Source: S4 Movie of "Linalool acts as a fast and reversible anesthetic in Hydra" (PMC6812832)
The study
The authors test linalool, a plant-derived alcohol, as a possible anesthetic for the freshwater polyp Hydra, including for surgery and for live fluorescence imaging.

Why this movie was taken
It is part of the single-channel, high-magnification imaging tests. Intact Hydra vulgaris (AEP strain background) expressing the calcium sensor GCaMP6s in the interstitial cell lineage, which includes the neurons, were mounted in tunnel slides. The body column was imaged in the GFP channel (shown in grey) with a 60x oil objective. Left (HM): animal in Hydra medium. Right (1mM LL): animal kept at least 10 min in 1 mM linalool. The movie steps through a z-stack, so successive frames differ in both depth and time. Methods give a 0.25 µm z-step and 500 ms exposure per slice; the figure describes a 7.5 µm stack, but the file has 61 frames, so the depth covered here is uncertain. No clock is printed. Playback 10 fps. Scale bar 10 µm.

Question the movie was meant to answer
How do tissue movement and the visibility of labelled cells and fine neuronal processes through the stack compare between the two conditions?

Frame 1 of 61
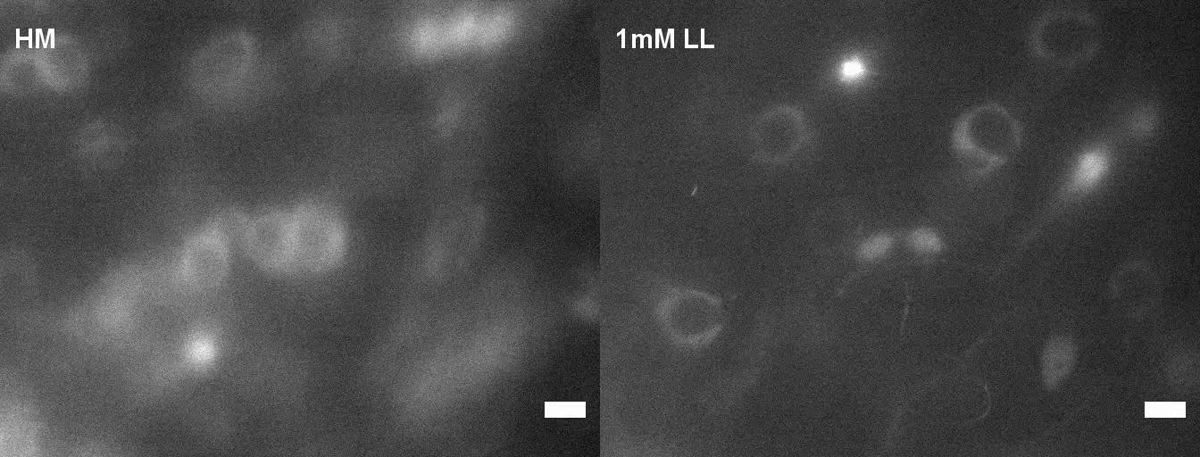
Hydra's body column is two sheets of epitheliomuscular cells, ectoderm and endoderm, on a shared mesoglea. Interstitial-lineage cells, including neurons, stem cells and stinging nematocytes, sit among them. The neurons form a diffuse net, and in other work its activity drives contraction of the epithelial muscle processes, so an unanesthetized polyp keeps shortening, stretching and bending. Here GCaMP6s fills the interstitial lineage, while the muscle-bearing epithelium is unlabelled and carries these cells along as it moves. The experiment asks whether linalool quiets that movement enough to follow fine neurites through depth.

In linalool, several cells form sharp rings about 15 µm across. GCaMP made in this lineage stays in the cytosol (PMC10907378), so a dark centre could be a large nucleus, as in an interstitial stem cell or early nematoblast, or a capsule, as in a nematocyte. Small compact bodies and a spindle-shaped cell trailing a thin process are probably neurons, and other faint neurites cross the tissue.

In Hydra medium, adjoining rounded cells form a blurred row, possibly a nest of dividing interstitial cells or nematoblasts, and no neurite is resolved. Motion during the exposure could cause this, but so could a different focal depth, so one frame cannot separate them. Brightness differences between cells may reflect sensor amount, focus or calcium, so they do not yet show firing.

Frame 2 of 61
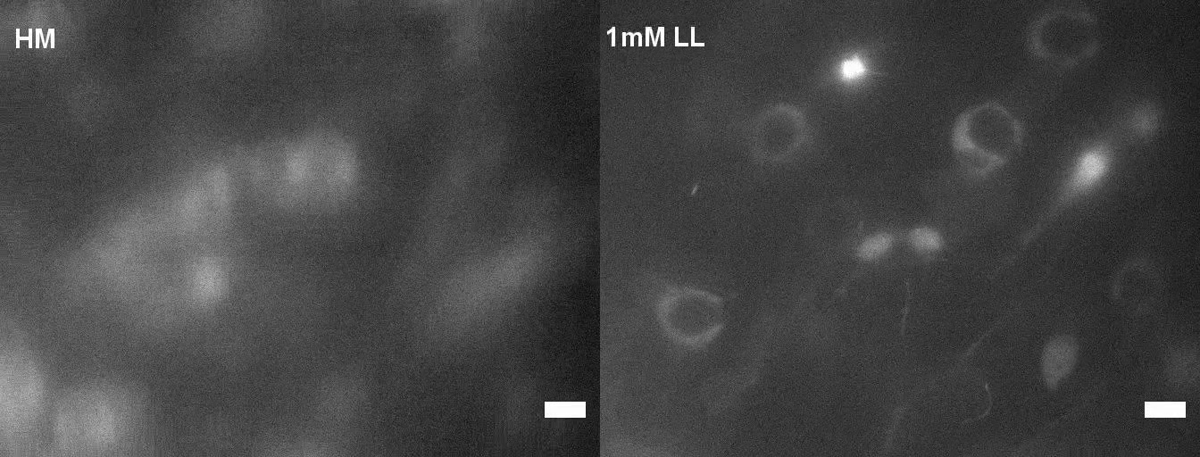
The unanesthetized polyp is moving its body wall. In Hydra medium, the row of rounded cells and the compact bright cell below it travel the same way by roughly 17 µm within one slice step, while new cells enter behind them. The elongated cell beside them goes farther, about 20 µm, and slightly sideways. Such largely shared displacement means the tissue carries its interstitial cells along; they are not migrating individually. The epitheliomuscular cells are probably contracting or extending the column. The whole animal sliding in its tunnel could supply the shared part, but not the elongated cell's lead, which hints at stretch or shear, tentatively because that cell is smeared. The cells smear along the direction of travel, so motion now clearly contributes to the blur, and the compact cell's dimming cannot be read as falling calcium.

In linalool, the ringed cells and probable neurons barely shift. Thin processes below the paired cell bodies and the curved neurite farther away stay traceable, slightly crisper as focus steps. This fits suppressed muscle activity, but one interval could also catch a resting animal.

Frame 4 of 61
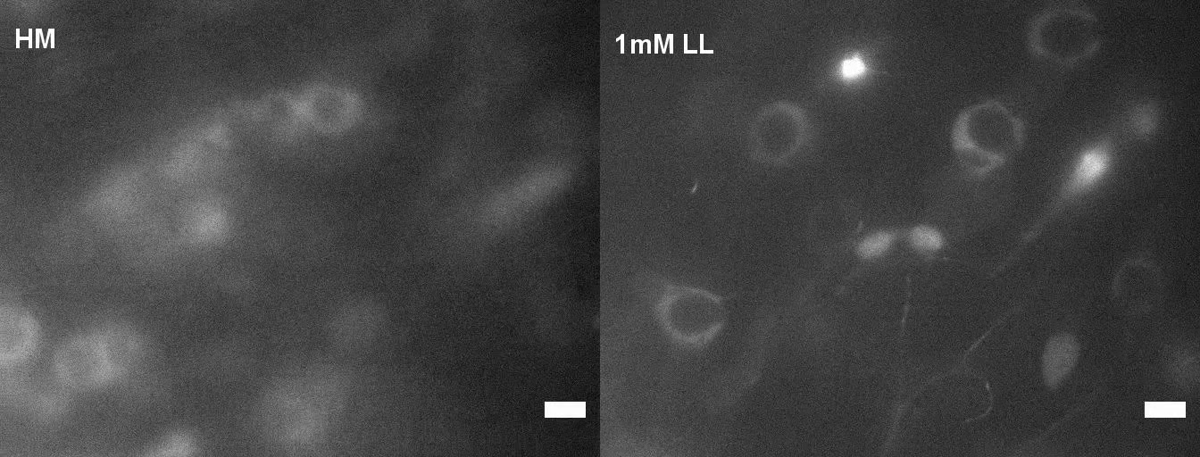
The unanesthetized body wall is still moving but slowing. In Hydra medium, the compact cell and the row above it travel about 9 µm in the first step and 5-6 µm in the next, after roughly 17 µm earlier. As they slow, the cells smear less: the far end of the row and the pair nearer the opposite edge now show rims around dark centres. This strengthens the reading of interstitial cells or nematoblasts, although focus is stepping too. Still, no neurite is resolved.

The elongated cell again moves farther, about 19-20 µm in all against 14-15 µm, and slightly sideways, ending a few micrometres farther from the compact cell. Whole-animal sliding alone would not separate them, so the tissue is probably stretching or shearing, perhaps as a contraction or extension winds down. The elongated cell's blurred edges make this tentative.

In linalool, labelled cells hold position across both steps. A straight neurite and the curved one now read as longer continuous lines, probably because focus reaches them while the tissue stays still.

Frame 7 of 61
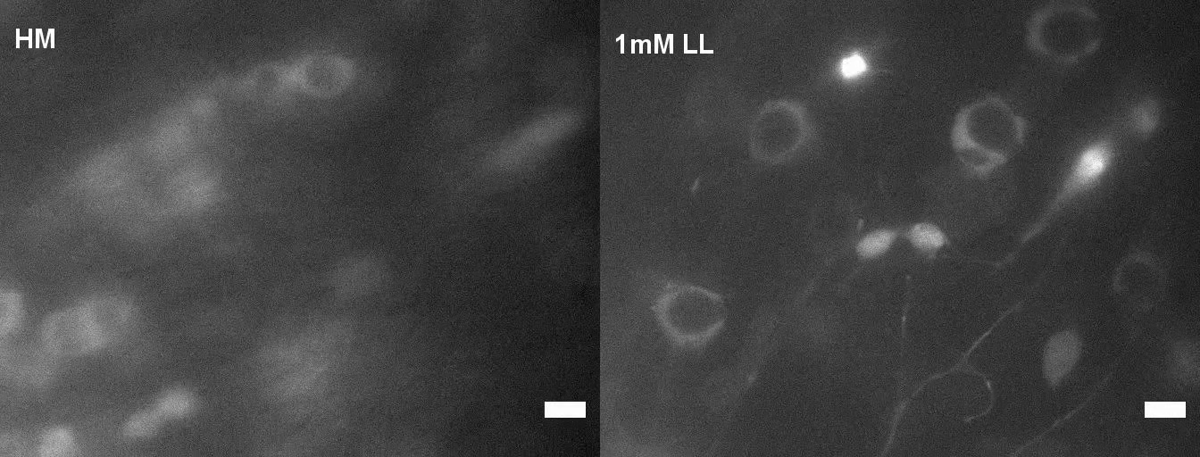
The unanesthetized body wall is still settling. In Hydra medium, the best-defined ringed cell at the end of the row moves about 4 µm in the first step, then about 2 µm in each of the next two. The elongated cell travels farther, roughly 13 µm in total against 8 µm, and drifts away from the lower pair, which shifts the opposite way sideways. This unequal motion supports tissue stretch or shear rather than sliding alone, probably as epithelial muscle processes change tension or recoil passively. The compact cell nevertheless softens as it slows, so it is probably leaving focus; motion is not the only source of blur here.

In linalool, labelled cells hold position to within about 1 µm. The straight and curved neurites now read as arms of one branching process, and the spindle-shaped neuron's process can be followed farther, toward a faint fiber beside the paired cells. These connections emerge with focus, not growth, and close approach does not prove synaptic contact.

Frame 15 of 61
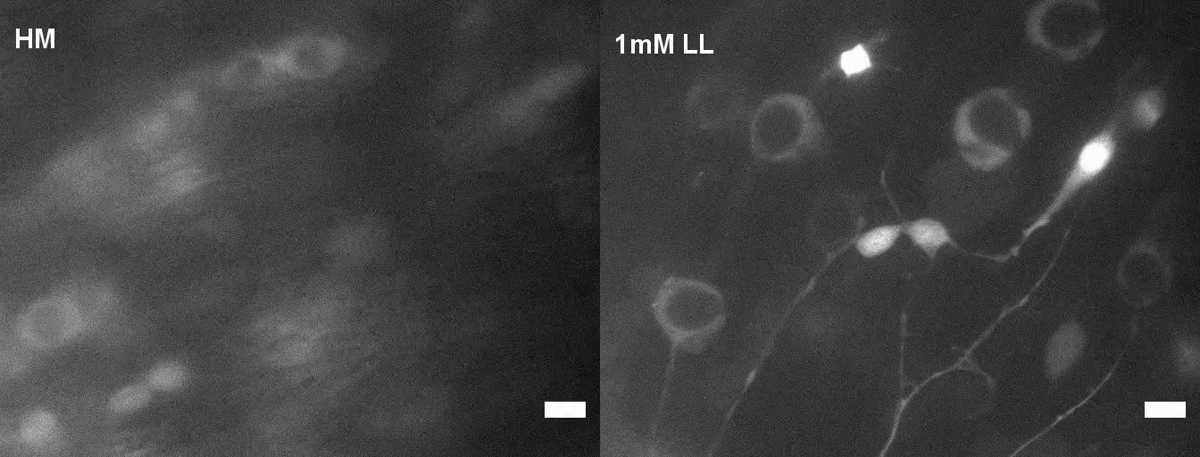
The unanesthetized body wall slows further, but unevenly. In Hydra medium, the row's end cell and the compact cell travel about 5 µm and the lower pair about 7 µm, mostly in the first two steps, and then creep at about 0.5 µm per step. The elongated cell covers about 11 µm and so keeps pulling away from the rest. The tissue is therefore still stretching or shearing, probably while the muscle processes settle toward a steadier tension. The pair, already two touching bodies, sharpens and one lower cell gains a clear rim. Yet most of the row stays hazy, fine parallel streaks break up the compact cell, and no neurite appears. Residual motion alone no longer explains the blur; focal depth or scatter through overlying tissue must contribute.

In linalool, cells drift together by 2 µm or a little less while the net comes into focus. One paired neuron's process now runs continuously to the spindle-shaped neuron; its partner sends out a long beaded neurite. A thin process also leaves one ringed cell, perhaps its own or a neurite passing beneath. The spindle cell's gradual brightening accompanies sharpening, so it is probably focus, though slow calcium rise remains possible.

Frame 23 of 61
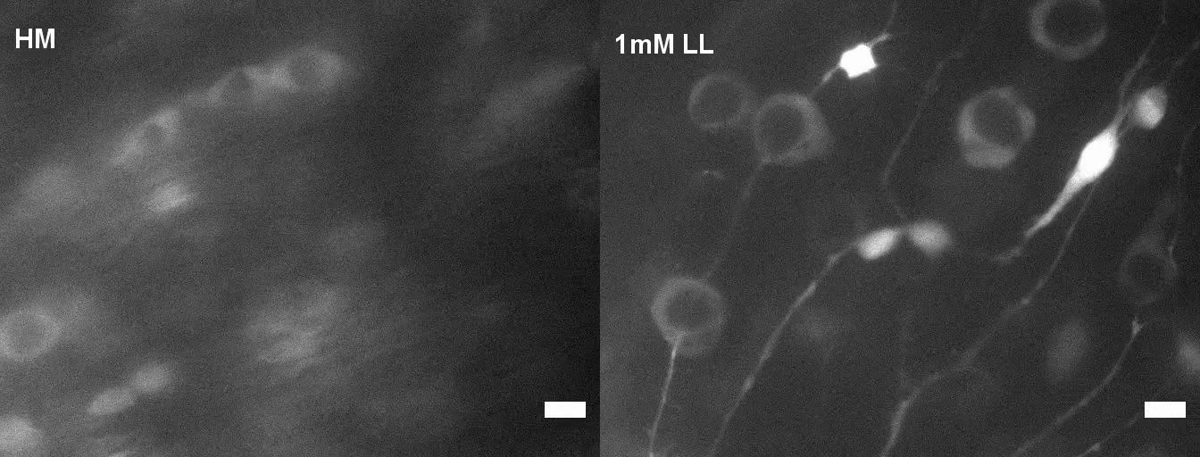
The unanesthetized body wall reverses its path. In Hydra medium, cells creep mainly sideways until about frame 17 and then turn back the way they came, with the fastest retreat, up to about 2 µm per step, around frames 20-21. By frame 23 the row's end cell and the bright compact cell below it have retreated about 4 µm, but the lower pair only about 2 µm, so the compact cell ends some 3-4 µm nearer the pair. The tissue is deforming as it backs up, probably through changing epithelial tension or passive recoil. Between faster steps, the row resolves into three ringed cells whose tapered ends meet. This supports a nematoblast nest, whose sister cells stay linked by cytoplasmic bridges (PMC2687796), though dividing interstitial cells remain possible. Still no neurite appears.

In linalool, labelled cells shift by only about 1 µm. The brightest angular cell now shows processes on opposite sides, identifying it as a probable neuron. One process lines up with fiber segments passing both ringed cells, favoring a neurite beneath them over a process of the ringed cell. The paired neurons and branched arbor soften as other fibers sharpen, so their dimming reflects focus rather than calcium.

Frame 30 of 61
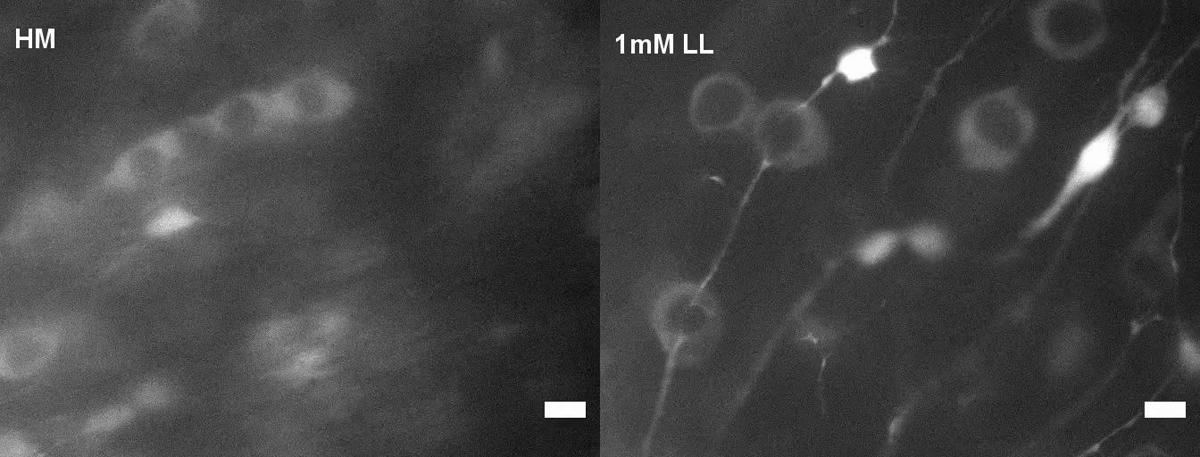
The unanesthetized body wall keeps retreating, now more coherently. In Hydra medium, all labelled cells travel back along the earlier path at up to about 1.5 µm per step, but the row moves about 6-7 µm, the compact cell below it about 5 µm and the lower ringed cell and pair about 4 µm, while another ringed cell enters behind the row. This gradient brings the cells closer together along the path, so the tissue is probably shortening in that direction on top of a shared shift, which could include the animal sliding. The compact cell brightens steadily as its outline sharpens to a tapered end, suggesting a neuron coming into focus, though a slow calcium rise remains possible. No neurite can be clearly followed.

In linalool, cells stay within about 1-2 µm. The angular neuron's process now runs nearly continuously past one ringed cell and across the other as that second cell's rim softens. This difference in depth strengthens the passing-neurite reading. A small branched process also emerges below the paired neurons as they blur, revealing another level of the net.

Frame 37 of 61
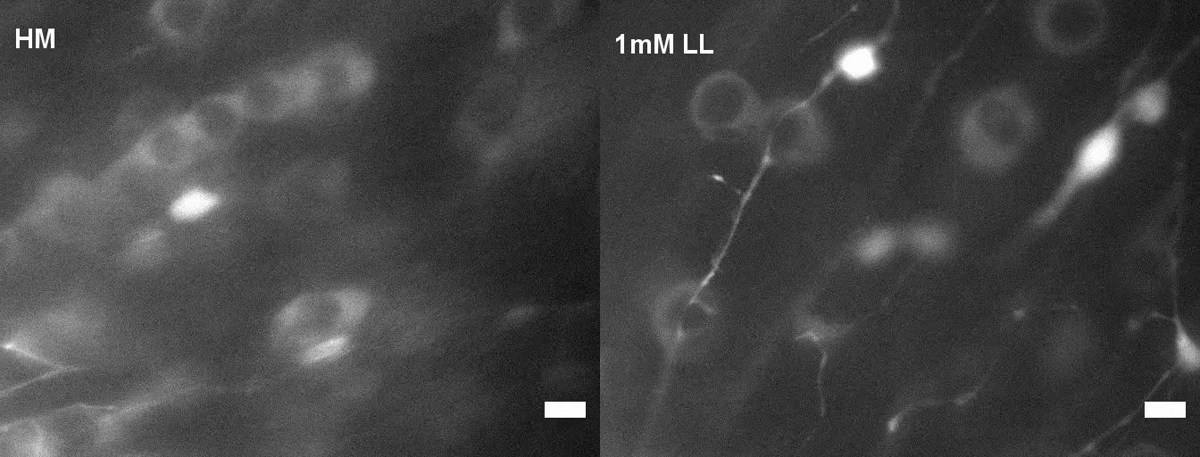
The unanesthetized body wall turns forward again, and its nerve net now becomes visible. In Hydra medium, the retreat ends near frame 32 and cells then move on at up to about 2 µm per step. Over the interval the row, compact cell and central ringed cell shift about 7-8 µm, the lower pair only about 5 µm, again suggesting deformation plus a shared shift. From about frame 33 thin neurites appear near the lower edge and stay traceable, so focus has probably reached a neuronal layer: this drifting tissue can show neurites at favorable depth. Four row cells now show dark centres, as expected for a nematoblast nest; nests of 4, 8 and 16 are known (PMC2687796). The compact cell's brightening still cannot be separated from focus.

In linalool, cells stay within about 1 µm. The angular neuron's process becomes beaded and continuous and crosses two ringed cells as their rims fade, confirming it as a passing neurite. A short side branch joins it from a bright spot present there since the first slice, so this branch probably climbs steeply through the depth. The branched process below the paired neurons leads to a small angular cell body, probably another neuron, and one near the edge sharpens with several processes.

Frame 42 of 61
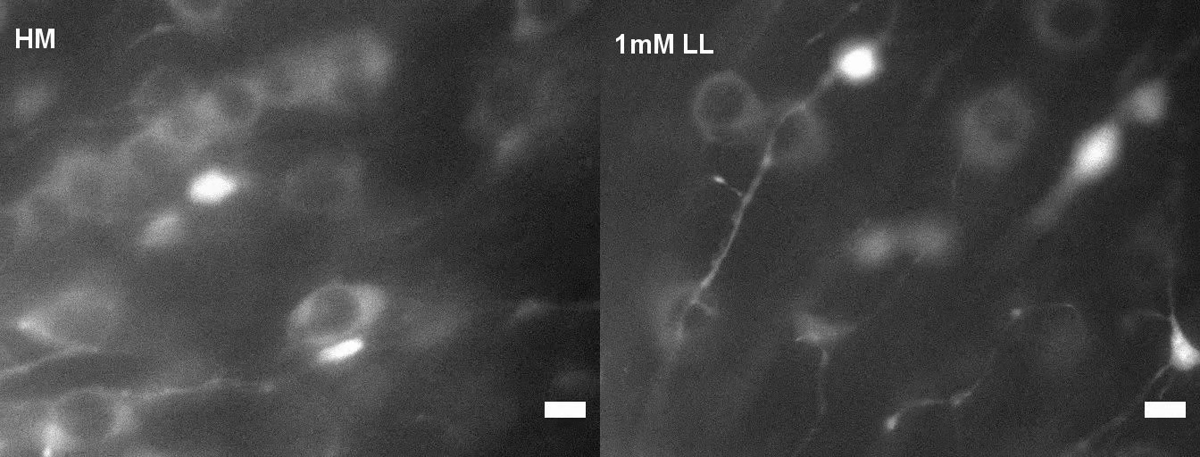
The unanesthetized body wall keeps moving forward, at just under 1 µm per step at first and nearly 2 µm per step for the compact cell by the end, still unevenly. In Hydra medium, the compact cell and nest travel about 5-6 µm, the lower ringed cell about 4 µm and a small body beyond it still less, as expected if slow epithelial tension changes deform the tissue on top of a shared shift. Even so, a beaded neurite from the lower corner becomes traceable over tens of micrometres while the nest grows hazier. Focus is therefore probably leaving the nest for a neurite-bearing level, and slow drift is tolerable within a single exposure. The elongated body against the lower ringed cell brightens as its edges sharpen, so focus explains this at least as well as calcium; it is probably a separate neuron.

In linalool, cells stay within about 1 µm. The edge neuron's soma and processes sharpen, the angular cell body below the paired neurons gains clearer corners, and a thin neurite now arcs around a faint ringed cell, while the paired and spindle-shaped neurons soften with depth.

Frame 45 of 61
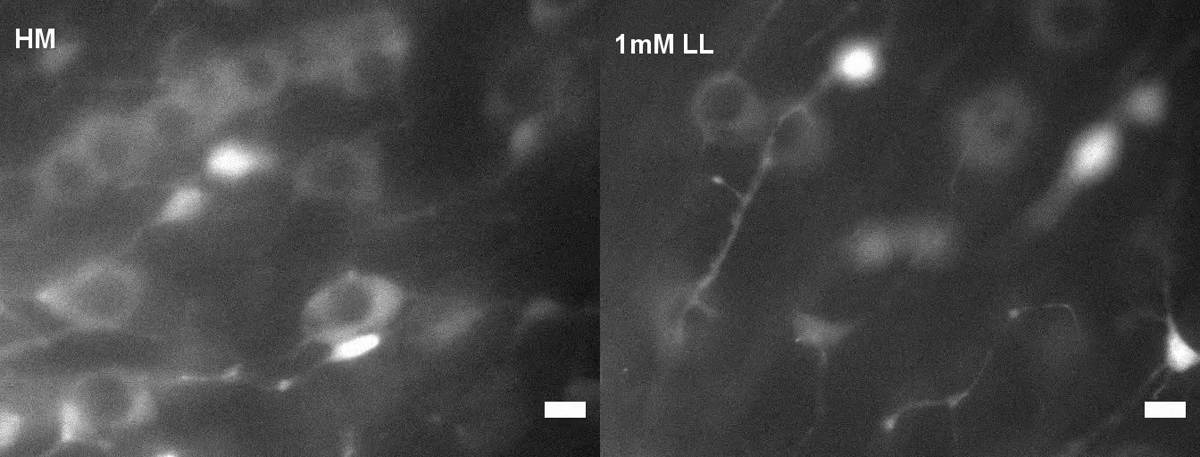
The unanesthetized body wall speeds up further, to roughly 2-3 µm per step for the compact cell. In Hydra medium, the nest leads with about 9-10 µm, the compact cell, its smaller neighbour and the ringed cell nearest the opposite edge travel about 8 µm, but the lower central ringed cell only about 4 µm. The compact cell therefore gains about 5 µm in lead over the central cell while their sideways gap narrows slightly: the tissue lengthens along the path, again fitting epithelial tension on top of a shared shift. Even while moving, the elongated body reveals a thin process that tapers toward the beaded neurite, and the smaller neighbour sharpens and gains a fine process, so both are probably neurons. Two nest cells also regain dark centres, so the nest is not simply leaving focus as I suggested; tissue movement in depth may add to the stage's steps.

In linalool, cells stay within about 1 µm. The long beaded neurite remains traceable with its side branch, and a faint fiber becomes clearer beside the ringed cell at its upper end. Stillness lets the net's levels be followed slice by slice.

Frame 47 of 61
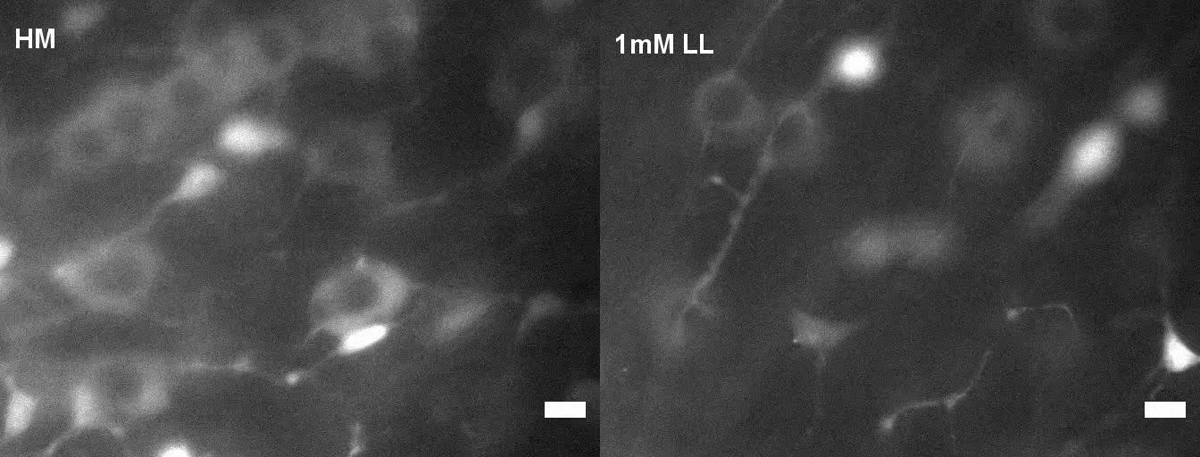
The unanesthetized body wall is still accelerating. In Hydra medium, the compact cell, its smaller neighbour and the tapered ringed cell each move about 3 µm, then about 3.5 µm. The central ringed cell and its adjoining elongated body cover only about 3-3.5 µm in total, mostly in the second step. The compact cell gains nearly 4 µm in lead over the elongated body, yet closes sideways by about 1.5 µm on a bright cell across the field. The tissue is therefore lengthening along the path and narrowing across it rather than only sliding, probably through changing epithelial tension.

The smaller neighbour's process now runs from its tapered end to the rim of the tapered ringed cell. This strengthens its identification as a neuron, but contact cannot be judged from overlap. Meanwhile the nest turns hazier, consistent with depth changing.

In linalool, cells and neurites hold position within less than 1 µm; the long beaded neurite and its side branch remain traceable. This contrast supports reduced body-wall movement, although dimmer or brighter cells still do not reveal firing.

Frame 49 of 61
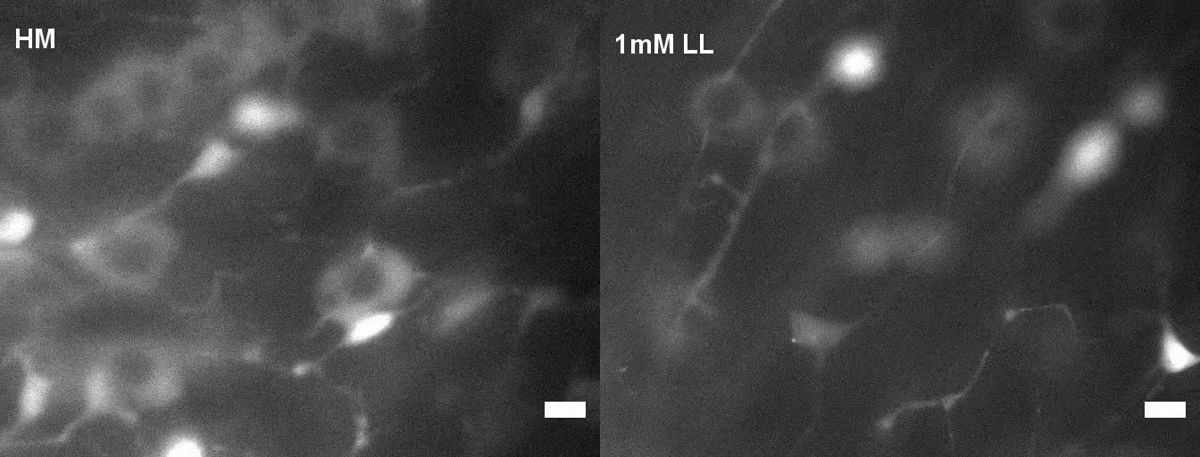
The unanesthetized body wall keeps moving fast but no longer accelerates clearly. In Hydra medium, the compact cell, its neighbour and the tapered ringed cell each move about 3 µm per step, whereas the central ringed cell and its elongated companion cover only about 3-3.5 µm in total. The two ringed cells close by about 2 µm sideways while the compact cell gains nearly 3 µm in lead, so the tissue is still narrowing across the path and lengthening along it, on top of a shared shift, probably under epithelial tension.

More of the net still becomes readable. The bright cell across the field now shows a nearly continuous process, making it a probable neuron, and the beaded node beside the elongated body connects through a thin arc to a process that was separate. These links emerge with depth, not growth.

In linalool, cells stay within about 1 µm. The main beaded neurite softens while a fine looping process sharpens beside its side branch, and another fiber becomes clearer across a fading ringed cell, as expected for focus stepping through still tissue.

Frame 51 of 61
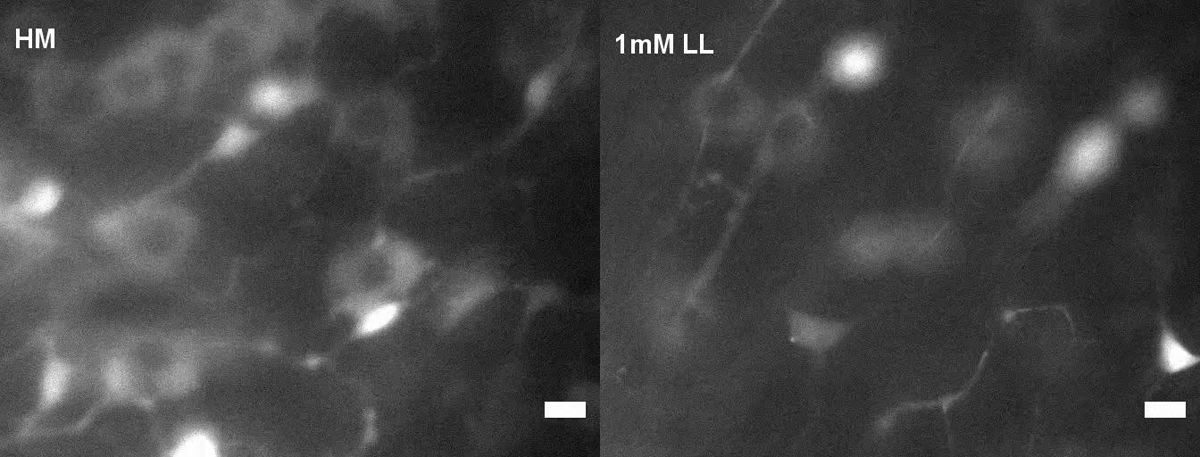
The unanesthetized body wall keeps moving at about 3 µm per step, still unevenly and without clear acceleration. In Hydra medium, the bright cell at the near edge travels roughly 9-10 µm as it enters the field, the compact cell about 6 µm and the tapered ringed cell about 7 µm, but the central ringed cell and its elongated companion only about 3 µm. The compact cell closes sideways by 2-3 µm on the neuron across the field while its lead over the companion grows by about as much, so the tissue keeps narrowing across the path and lengthening along it on top of a shared shift, probably under epithelial tension.

That neuron's process stays traceable, while the tapered ringed cell's rim and the process reaching it soften. Two nest cells show clearer dark centres again, so different parts of the tissue pass through focus at different moments.

In linalool, cells stay within about 1 µm. The main beaded neurite fades further, while the fiber across the distant ringed cell sharpens and lines up with a segment crossing the blurred paired neurons, probably one neurite running at another depth.

